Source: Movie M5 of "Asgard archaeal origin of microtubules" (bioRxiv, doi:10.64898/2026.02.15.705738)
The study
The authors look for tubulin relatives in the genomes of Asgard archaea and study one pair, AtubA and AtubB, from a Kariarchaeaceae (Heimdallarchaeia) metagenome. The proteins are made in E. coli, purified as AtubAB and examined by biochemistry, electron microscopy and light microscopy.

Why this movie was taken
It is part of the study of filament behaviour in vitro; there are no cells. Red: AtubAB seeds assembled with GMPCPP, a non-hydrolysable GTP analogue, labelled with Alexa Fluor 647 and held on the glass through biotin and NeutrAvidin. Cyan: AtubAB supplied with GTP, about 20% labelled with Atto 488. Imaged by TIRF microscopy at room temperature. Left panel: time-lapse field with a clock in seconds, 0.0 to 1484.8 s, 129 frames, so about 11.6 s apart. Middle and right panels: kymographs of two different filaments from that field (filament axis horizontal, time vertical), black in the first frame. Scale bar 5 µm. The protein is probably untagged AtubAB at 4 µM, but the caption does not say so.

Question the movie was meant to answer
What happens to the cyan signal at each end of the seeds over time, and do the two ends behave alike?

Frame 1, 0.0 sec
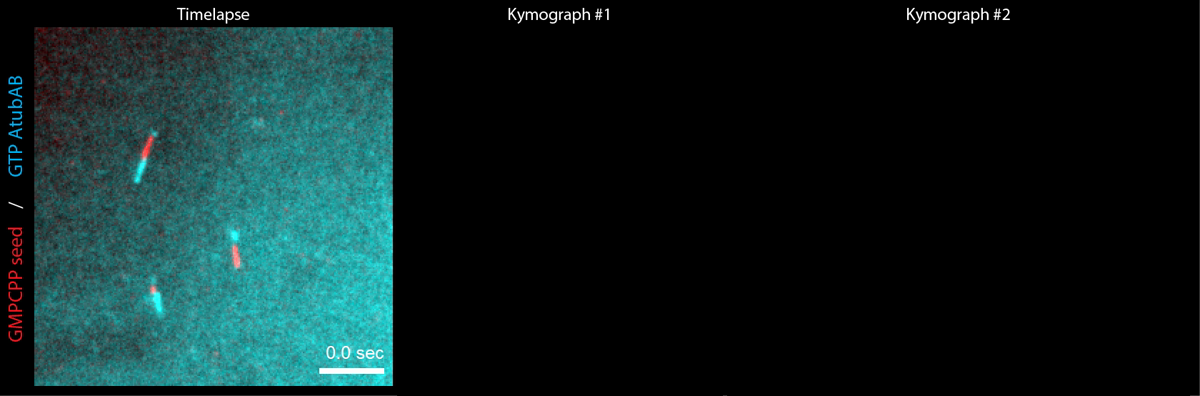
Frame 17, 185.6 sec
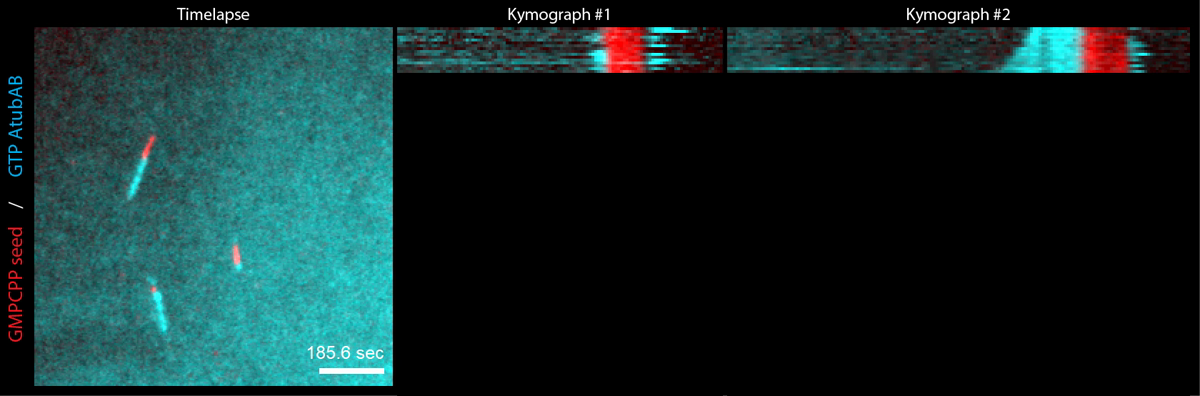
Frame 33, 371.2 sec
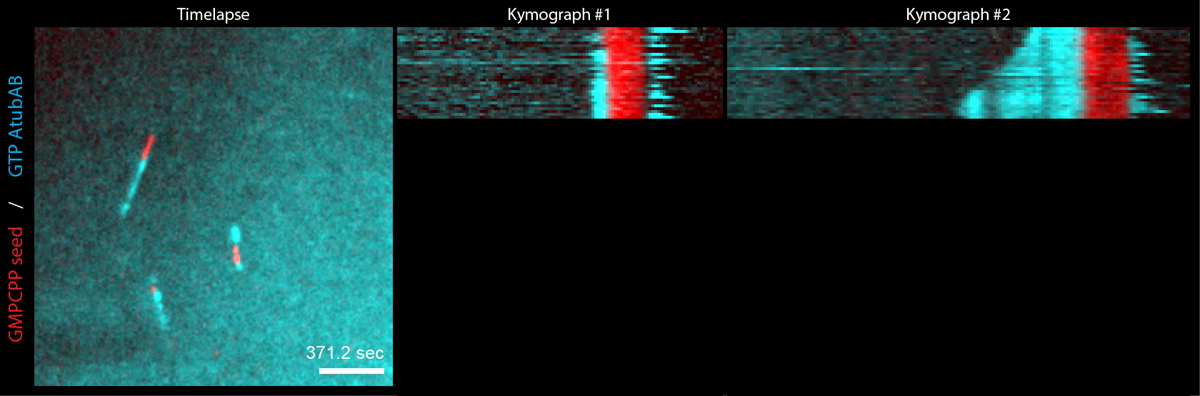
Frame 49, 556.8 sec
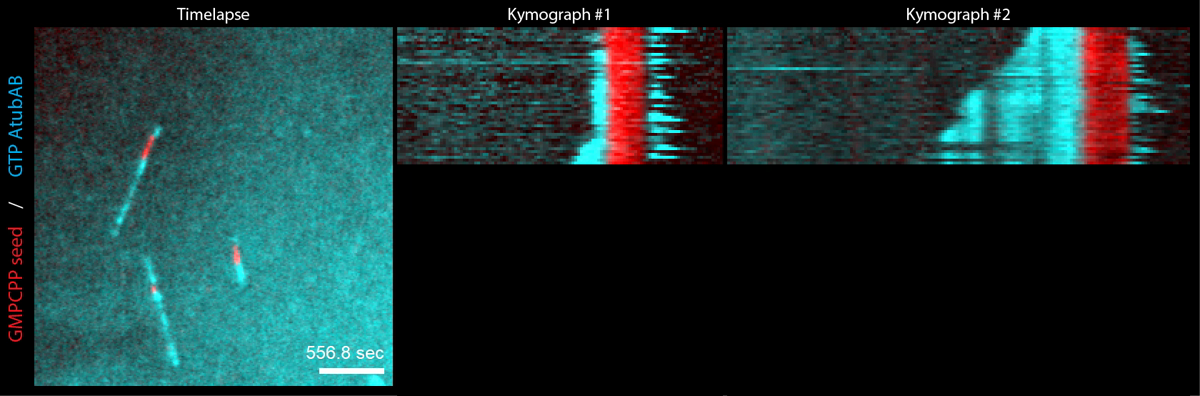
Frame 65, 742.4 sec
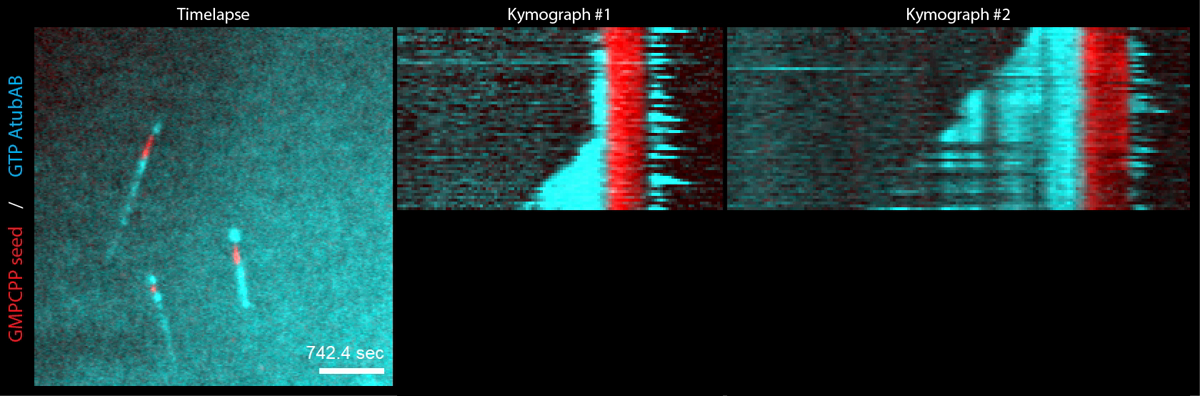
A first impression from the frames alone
The slow AtubAB end never undergoes catastrophe, while the fast end of the same filament collapses repeatedly. Seen: one end of each seed gains GTP-AtubAB at about 0.45 µm per minute with no collapse to the seed in nearly 25 minutes (upper seed to almost 13 µm, middle to about 8.5 µm). The opposite end grows about four times faster, then loses its segment within a frame or two. Known: eukaryotic microtubule minus ends also show catastrophe in vitro, less often than plus ends. Inference: both ends are built from the same protein in the same pool, and most of the slow-end lattice is many minutes old and has probably hydrolysed its GTP. The difference in survival therefore probably lies in the tip structure or cap, not in the bulk lattice. The basic asymmetry is what the movie set out to test; the complete absence of slow-end catastrophe is the unusual part.

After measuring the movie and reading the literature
Slow end of archaeal microtubule does not collapse
In this 25-minute movie none of three archaeal mini microtubules lost an established slow-end extension while their fast ends collapsed at least 42 times, a contrast that another group has since published for proteins from the same two genes.

None of three slow ends lost an established extension in 25 minutes, while the fast ends of the same filaments collapsed at least 42 times. That supports the first reader's contrast, but not a strict 'never': on the middle seed a 0.3-0.4 µm slow-end stub seems to form, go missing around frames 7-8 and return. It is near noise, and losses below about 0.7 µm would be missed anywhere.

Slow extensions reach 13.05 µm (upper) and 8.5 µm (middle); the lower leaves the crop at about 7.2 µm. The trap is that they often seem to vanish as the free filament swings out of the evanescent field. Of 53 such episodes over 1 µm, 51 return, each at 2.9 µm/min or faster, against growth of about 0.5; two are open at the last frame. Frame 114, when the lower filament nearly disappears and is whole again at 115, is the clearest. Old speckle patterns return in the upper and lower filaments; the same test is inconclusive for the middle one. As a control, one absence test was applied beside the seed on both ends: over frames 41-129 it fired in 0 of 89 frames at every slow end, but in 24-42 frames at the fast ends.

The inference that stability lies at the tip is untested here. It needs a cut, a washout or a nucleotide signal. What is seen is that both ends share one pool and that slow ends stalled for over 150 s in all three filaments without collapsing, so continued growth is not obviously the protection.

The paper reports the contrast: medians 0.48 and 1.80 µm/min, plus-end catastrophes, and slow ends without collapse in Fig. S4A. It is inconsistent about absence: the Results say slow ends do show dynamic instability, and Fig. S4B gives them a 452 s lifetime before catastrophe. A constant rate of that size predicts about ten collapses here. Choice of long filaments, or lifetimes that include interrupted growth episodes, could explain this; the paper does not let me choose.

The striking part is already in print. PMC13371889 used the same two genes, saw steady growth at one end and a sawtooth at the other, and detected no minus-end catastrophe under any tested condition. More frequent plus-end catastrophe is also long known for eukaryotic tubulin, as cited in PMC10945504. The finding is real but known. What remains is the disagreement between Fig. S4B and both this movie and PMC13371889.

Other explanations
1. Slow-end collapse is rare rather than absent and three long filaments were chosen for display: about 50%, compatible with the main explanation. For: Fig. S4B gives minus ends a 451.9 s lifetime; the middle stub at frames 7-8. At that rate, taken as constant, 4,454 filament-seconds should give 9.9 events (chance of none about 5e-5); the real distribution is not exponential, so this is a rough check. The mismatch points to display choice, different days, or S4B lifetimes that are growth episodes ended by stalls, loss of view or end of recording; the paper does not say which.
2. Large slow-end collapses mistaken for swinging: about 3% for upper and lower, about 5% for middle (return speed holds, 8 of 8 episodes; speckle test inconclusive). Open below 0.7 µm.
3. Fast-end collapses are themselves swinging: under 5%; signal restarts near zero and regrows as a sawtooth.
4. Slow extension held to the glass and so unable to shrink: about 5%; biotin is stated for seeds, and the extension swings.
5. Different lattice or bundling at the slow end: about 8%; untested.

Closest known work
NEAREST: PMC13371889 (opened), Sci Adv July 2026. Same genes: MDH5401500.1 with an extended N-terminus and MDH5401501.1, the accessions of the source's AtubA and AtubB. One end elongates steadily, the other shows a sawtooth and shrinks to GMPCPP seeds; 'Catastrophe events at the minus end were not detected under any tested condition'. Differs: tagged construct with other start residues, temperature and concentrations, slower plus end, 30-60 s frames. Left as new: only the conflict with Fig. S4B and the stalls.
PMC13394414 (opened): published version of the source; same numbers and same ambiguous sentence; its figures were not viewed.
PMC10945504 (opened): eukaryotic plus and minus ends, buried versus exposed nucleotide; cites Walker 1988 and Strothman 2019 for more frequent plus-end catastrophe. Differs: measures growth rates, eukaryotic tubulin.
PMC4244570 (opened): phage PhuZ collapses to GMPCPP seeds; unidirectional growth, no slow but stable growing end.
Not opened: Strothman 2019, Walker 1988, the 2017 BtubAB paper (not returned by searches).

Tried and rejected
Slow-end collapse as the cause of dark kymograph rows: rejected for large losses by return speed in 51 of 53 episodes (two open at the end), and by speckle return in upper and lower only. Middle speckle test, four windows in all: inconclusive. Growth-rate cap (slower end should be less stable): opposite to what is seen. Bleaching: signal beside the seed falls only slightly (upper about 147 to 118). Duplicate frames: none found. First automatic tip trace jumped to passing bright objects in the upper filament; replaced by a stepwise envelope. My first statement that losses return at 26-54 µm/min used single-frame maxima; corrected to 2.9 µm/min or more per episode.

